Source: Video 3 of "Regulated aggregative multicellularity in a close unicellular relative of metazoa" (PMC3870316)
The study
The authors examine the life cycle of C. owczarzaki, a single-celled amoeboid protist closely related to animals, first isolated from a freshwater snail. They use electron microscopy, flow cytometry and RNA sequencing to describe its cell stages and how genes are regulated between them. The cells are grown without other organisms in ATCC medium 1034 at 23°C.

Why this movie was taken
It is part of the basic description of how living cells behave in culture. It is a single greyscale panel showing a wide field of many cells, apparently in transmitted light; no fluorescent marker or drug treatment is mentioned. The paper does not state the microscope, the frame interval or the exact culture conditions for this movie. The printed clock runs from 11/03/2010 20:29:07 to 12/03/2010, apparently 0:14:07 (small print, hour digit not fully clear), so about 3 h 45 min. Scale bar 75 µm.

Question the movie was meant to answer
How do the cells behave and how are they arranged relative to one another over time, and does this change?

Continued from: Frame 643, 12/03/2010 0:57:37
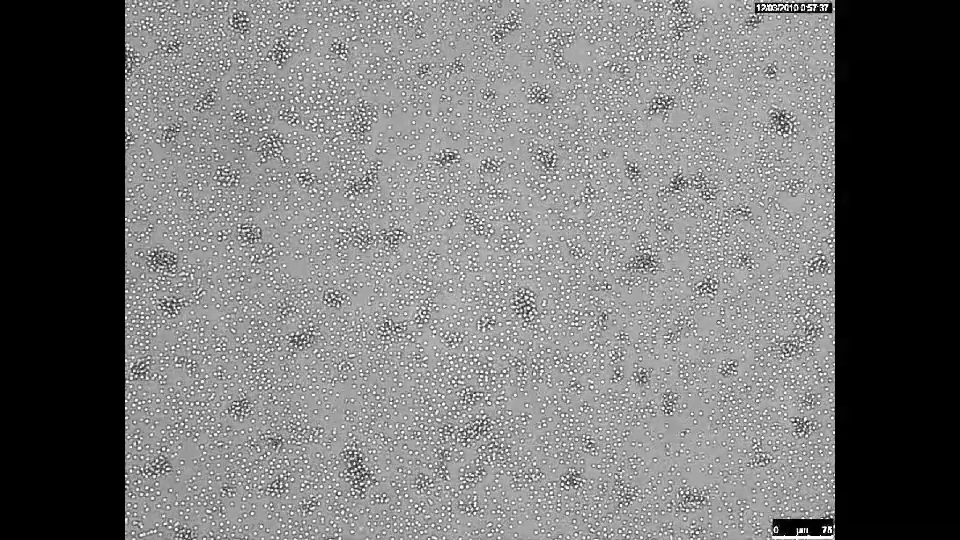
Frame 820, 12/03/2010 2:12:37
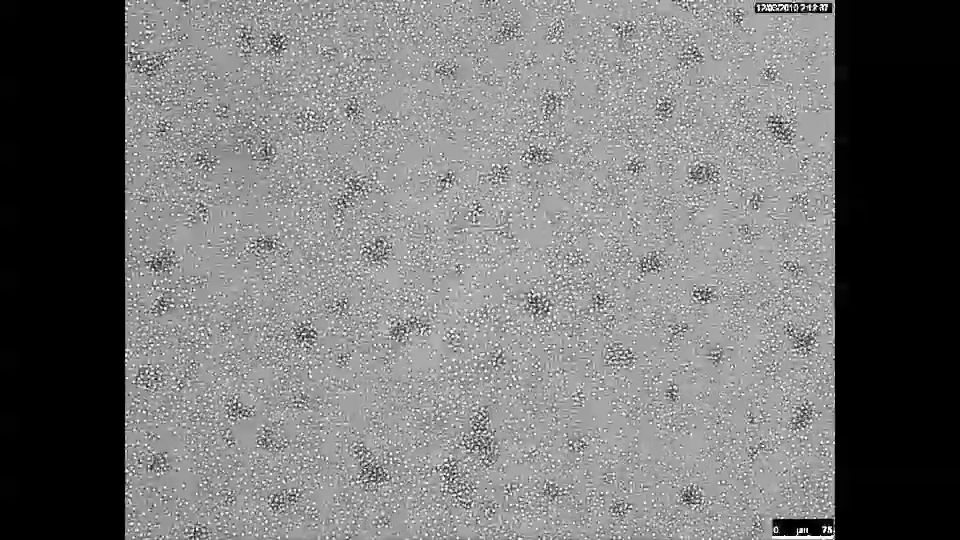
Some Capsaspora clusters now merge and then round up, stronger evidence for cohesion between cells than persistence alone. Left of centre, the two groups I described as separating are linked again within about 15 minutes, shorten into one elongated mass and become a compact cluster over roughly 50 minutes, so that separation was temporary. The neighbouring clumps in the upper right also become one group. Cells probably crawl and exchange neighbours while adhesion favours more contacts, much as other cohesive cell groups round up.

In the lower centre, a loose band gathers into a large column that lasts despite changing shape. Fluidity remains: a pair just above loosens before drawing together again, the ragged oval right of centre becomes smaller and tighter, and a group in the upper left shrinks. Most cells stay single. Compression blurs individual cells at the end, so their apparent loss is not evidence of lysis or recruitment.

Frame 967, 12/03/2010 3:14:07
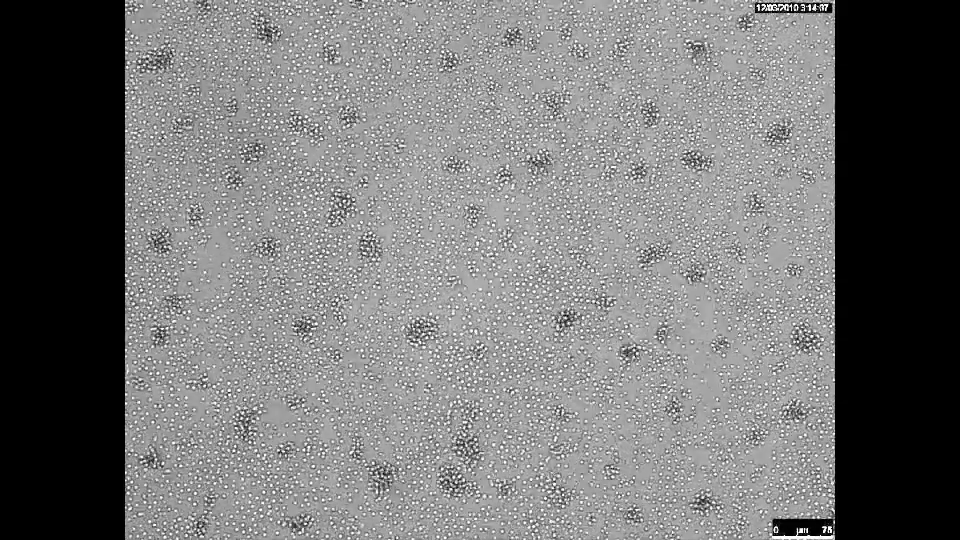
Some Capsaspora clusters now travel as groups as well as round up, bringing neighbours closer together. A far-left cluster creeps toward its neighbour over the hour while tightening. One just right of centre shifts tens of micrometres toward a smaller group, mostly in the second half hour. Others hold position or move differently, so uniform drift is unlikely, and my description of clusters as anchored was too general. Crawling cells probably pull a cohesive group along, although gain on one side and loss on the other could look the same.

In the upper left, two adjacent clusters coalesce into one. The broad central group stays elongated for about 40 minutes, then becomes compact and rounded within roughly the next 20, which again fits adhesion favouring more contacts. The lower-central column shortens, but remains separate from its rounded neighbour. A broad group toward the right shrinks, so consolidation is still selective. Clearly visible single cells fill the field again, confirming that they had not been lost.

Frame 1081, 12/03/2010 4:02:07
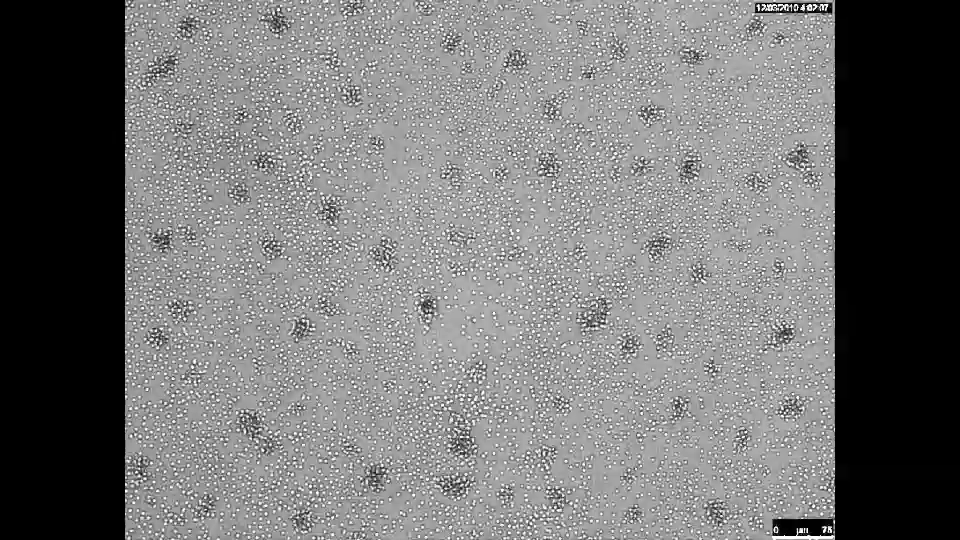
Capsaspora clusters can now be seen meeting and fusing, completing an approach noted earlier. The cluster just right of centre closes on its smaller neighbour slowly over about 40 minutes, touches it, then joins it within roughly the last ten minutes into one broad mass. This supports real group movement, because the smaller group stays recognisable until contact. Crawling probably brings such groups together, and adhesion then holds them while cells repack.

Packing also changes without fusion: a cluster in the upper right turns its long axis from crosswise to upright while staying near its place, and an elongated group below it rounds up. The central cluster, compact earlier, contracts to a smaller, darker knot as a wide, nearly cell-free gap opens beside it. Its cells may have stacked, or some may have left; the two cannot be separated here. The far-right cluster creeps about 30 µm inward from the field edge, mostly in the last half hour, at nearly constant size, which again fits a group moving as a unit. The lower-central column still has not joined its neighbour. Most cells remain single, so consolidation is still selective.

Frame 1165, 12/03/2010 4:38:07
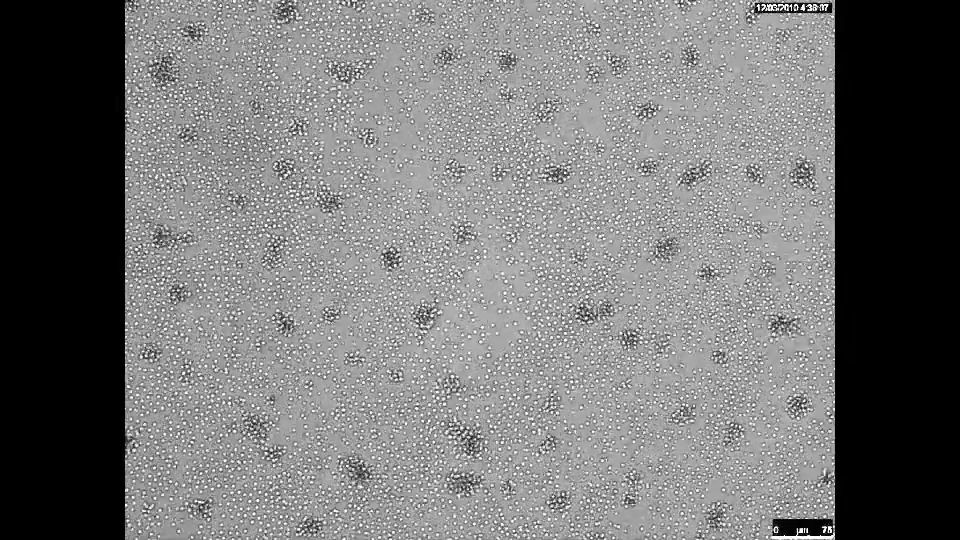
The Capsaspora clusters keep merging and rounding up, but fusion does not commit them to one shape. The newly joined mass right of centre lengthens within about the first ten minutes and stays in two lobes, ending with a narrow waist, so I was too quick to call that fusion complete. Its cells probably adhere but have not mixed thoroughly.

The dark central knot spreads into a broader, lighter group within minutes. Cells spreading out from a tighter or stacked arrangement would fit this better than lasting cell loss, though recruitment could add to it. The gap beside it stays largely clear.

Elsewhere, an upper-left cluster shifts toward a loose group and joins it over roughly 20 minutes into one broad patch. The elongated cluster farther left rounds up, and another just left of centre tightens. The lower-central column remains separate. After more than eight hours, most cells are still single.

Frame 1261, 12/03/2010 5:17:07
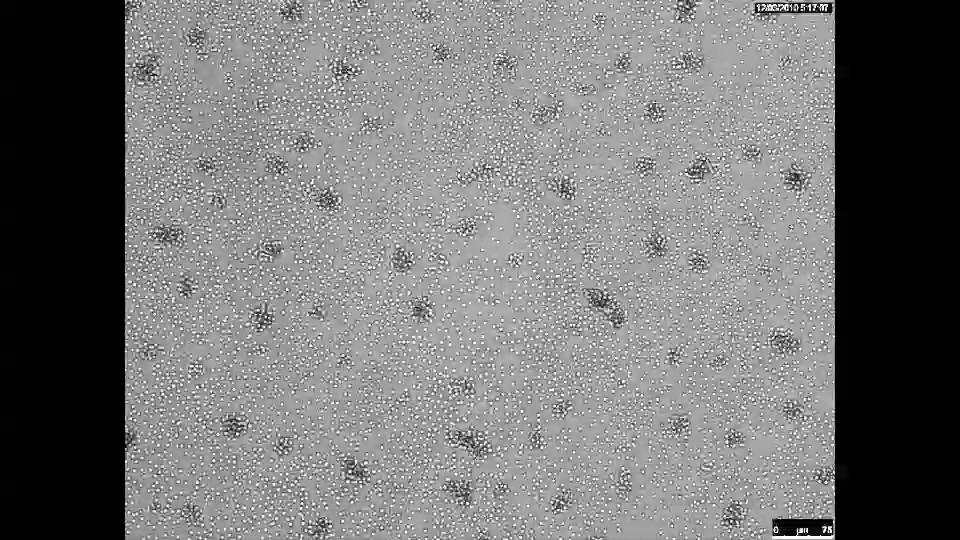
The Capsaspora clusters continue to fuse stepwise, with merged groups re-rounding before meeting the next. Right of centre, the two-lobed mass closes its waist within about six minutes, so that narrowing was temporary and the fusion I doubted did proceed. A compact cluster below it then closes in, makes contact after roughly 15 to 20 minutes, and stays attached, yet about 20 minutes later both remain recognisable as lobes of one curved mass. Contact therefore seems to hold groups before they round up together, at different speeds; probably adhesion secures the junction while crawling cells repack more slowly.

At the far left, a cluster absorbs its small side group. In the lower left, an irregular cluster creeps steadily some 25 µm while compacting, supporting collective crawling, although cell exchange at its edges remains possible. Near the centre, two loose groups are replaced by one elongated group. The lower-central column lies more crosswise but is still separate from its neighbour. Most cells remain single; image compression probably explains their sparser look at the end.

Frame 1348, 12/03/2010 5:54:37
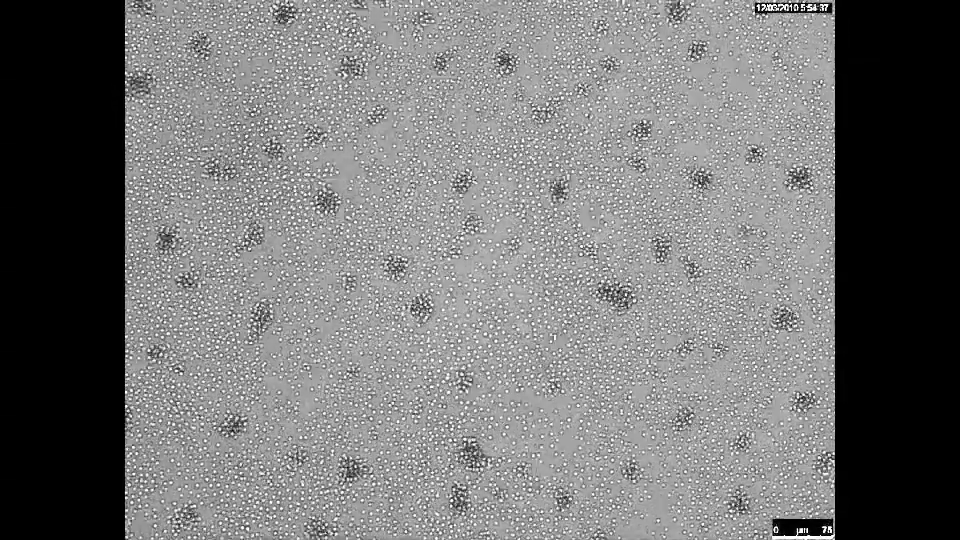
The fused Capsaspora mass right of centre is now erasing the boundary between its two lobes, the slow phase that follows contact. Its narrow curve thickens, and by roughly 20 to 25 minutes the notch has closed, leaving a broad, dense oval. Cells probably keep crawling past one another while adhesion favours more contacts, so the group shortens as a cohesive unit.

Near the right edge, a cluster shifts about 30 µm, stretching on the way and rounding up by the end. Nearby clusters do not share this displacement, so collective crawling fits better than flow. In the upper right, one cluster creeps closer to a smaller neighbour. Closeness alone does not ensure fusion: the pair just above the oval draws together early, then stays separate.

The lower-central column compacts but still has not joined its neighbour, while a cluster left of centre lengthens. Single cells are crisp and abundant again, so they had not been lost, and consolidation remains selective.

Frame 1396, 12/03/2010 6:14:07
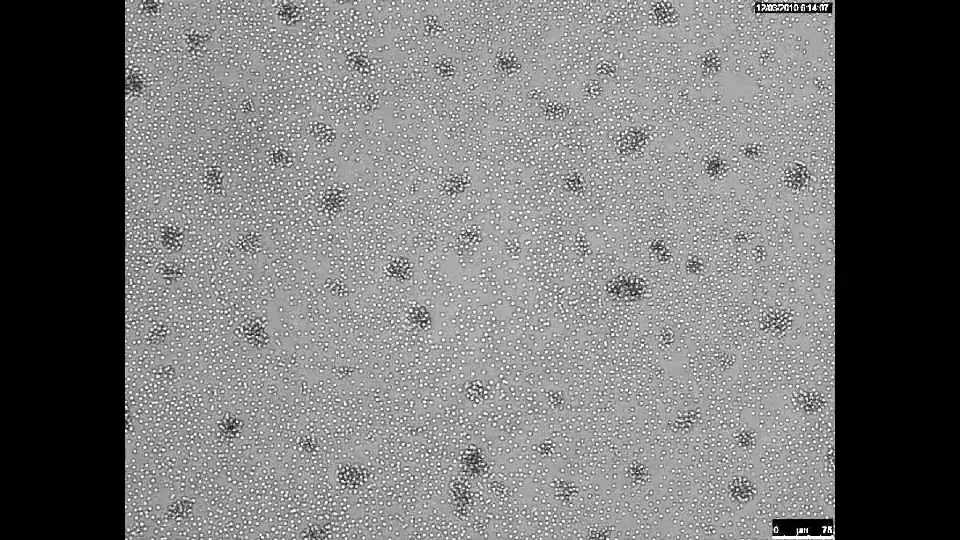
The Capsaspora clusters fuse again, and this time contact and rounding up follow each other quickly. In the upper right, the cluster that was creeping toward its smaller neighbour makes contact within about six minutes. The boundary between them is lost over roughly the next six, leaving one broad, rounded group whose cells look more loosely packed than in the darker clusters nearby. Looser packing may let crawling cells exchange neighbours faster, while adhesion holds the new junction. The denser mass right of centre changes more slowly and is still a crosswise oval.

A nearby cluster shifts about 20 µm toward another without touching it, and the pair above the oval stays distinct. The lower-central column and its neighbour are now nearly touching, but fusion is not clear. Left of centre, the lengthened cluster becomes broader and rounder. Below and to the right of the oval, two loose groups move farther apart and thin out, so approach and cohesion remain selective. Most cells are still single.

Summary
Capsaspora cells behave here as a mostly single-celled population with small, fluid groups, some of which become cohesive. From 20:29 to about 21:14, single cells exchanged neighbours within 90 seconds, and loose, irregular clusters gathered and loosened with no net growth. Between 22:29 and 23:44, some clusters lasted and enlarged modestly. From about 00:00 to 02:12, neighbouring groups merged and rounded up over tens of minutes. By 03:14 some groups were shifting by 30 to 50 µm in an hour, and from about 04:00 to 06:14 several met, fused and slowly lost the boundary between them, while others stayed apart or shrank.

Between about 21:15 and 06:14, clusters fell from roughly 108 to 68, and their mean area rose from about 480 to 660 µm², most of that by about 02:00. Their share of the field stayed near 9 to 10%. The groups therefore coarsen and compact rather than draw in more and more of the free cells.

The likely mechanism is crawling that brings cells together and weak adhesion that retains them while they repack, as in a viscous droplet. In other work, retracting filopodia that link neighbours pull Capsaspora cells together (PMC13171883), so pulling could replace or add to crawling. Filopodia, adhesion molecules and division were not resolved. The clock spans about 9 h 45 min, ending at 06:14 rather than 00:14.

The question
The movie answers this partly. Arrangement clearly changes: the ragged clusters and strings at 20:29 and 21:14 give way to fewer, rounder, often darker clusters at 03:14 and 06:14, separated by single cells. Cells and clusters are mobile, and no coherent current explains this. The population does not gather into one aggregate, most cells are still single at the end, and the number of cells counted stays nearly flat. In the study's aggregation movie (Video 2), dense clusters instead arise from almost none within about two hours; here they are present from the start.

The movie does not show how cells move, what holds them together, whether clusters gain cells by recruitment or division, or whether single cells are amoebae or cysts. Without a marker or a treated control, active aggregation is not proved.

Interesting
1. Clusters coarsen like droplets: ragged groups round up, fuse and become fewer, then growth in mean size nearly stops after about 02:00 while packing keeps tightening. Adhesion may give groups an effective surface tension. I am fairly confident of the pattern, less of the cause. Measure cluster size, number and fusion times with and without calcium chelation, which dissociates Capsaspora aggregates (PMC9170242), integrin-blocking peptides or actin inhibitors.

2. Single cells become more evenly spaced. Their nearest-neighbour distance rises from about 1.43 to 1.55 times the random expectation for their density, although free cells are no sparser. Filopodia, which reach 24 µm (PMC12422584), may hold neighbours apart, so cells could switch between keeping their distance and adhering. Confidence is moderate in the spacing and low in the cause, because clearing of small groups could also even it out. Image membrane-labelled filopodia at high magnification while measuring spacing.

3. Some clusters move as units, and a loosely packed pair lost its boundary within about six minutes of contact, while two fusions of denser groups took about 40 to 50 minutes each. Packing may set fluidity. Confidence is low, with few examples. Track sparsely labelled cells in mixed cultures to separate collective crawling from exchange, and relate mixing to density.

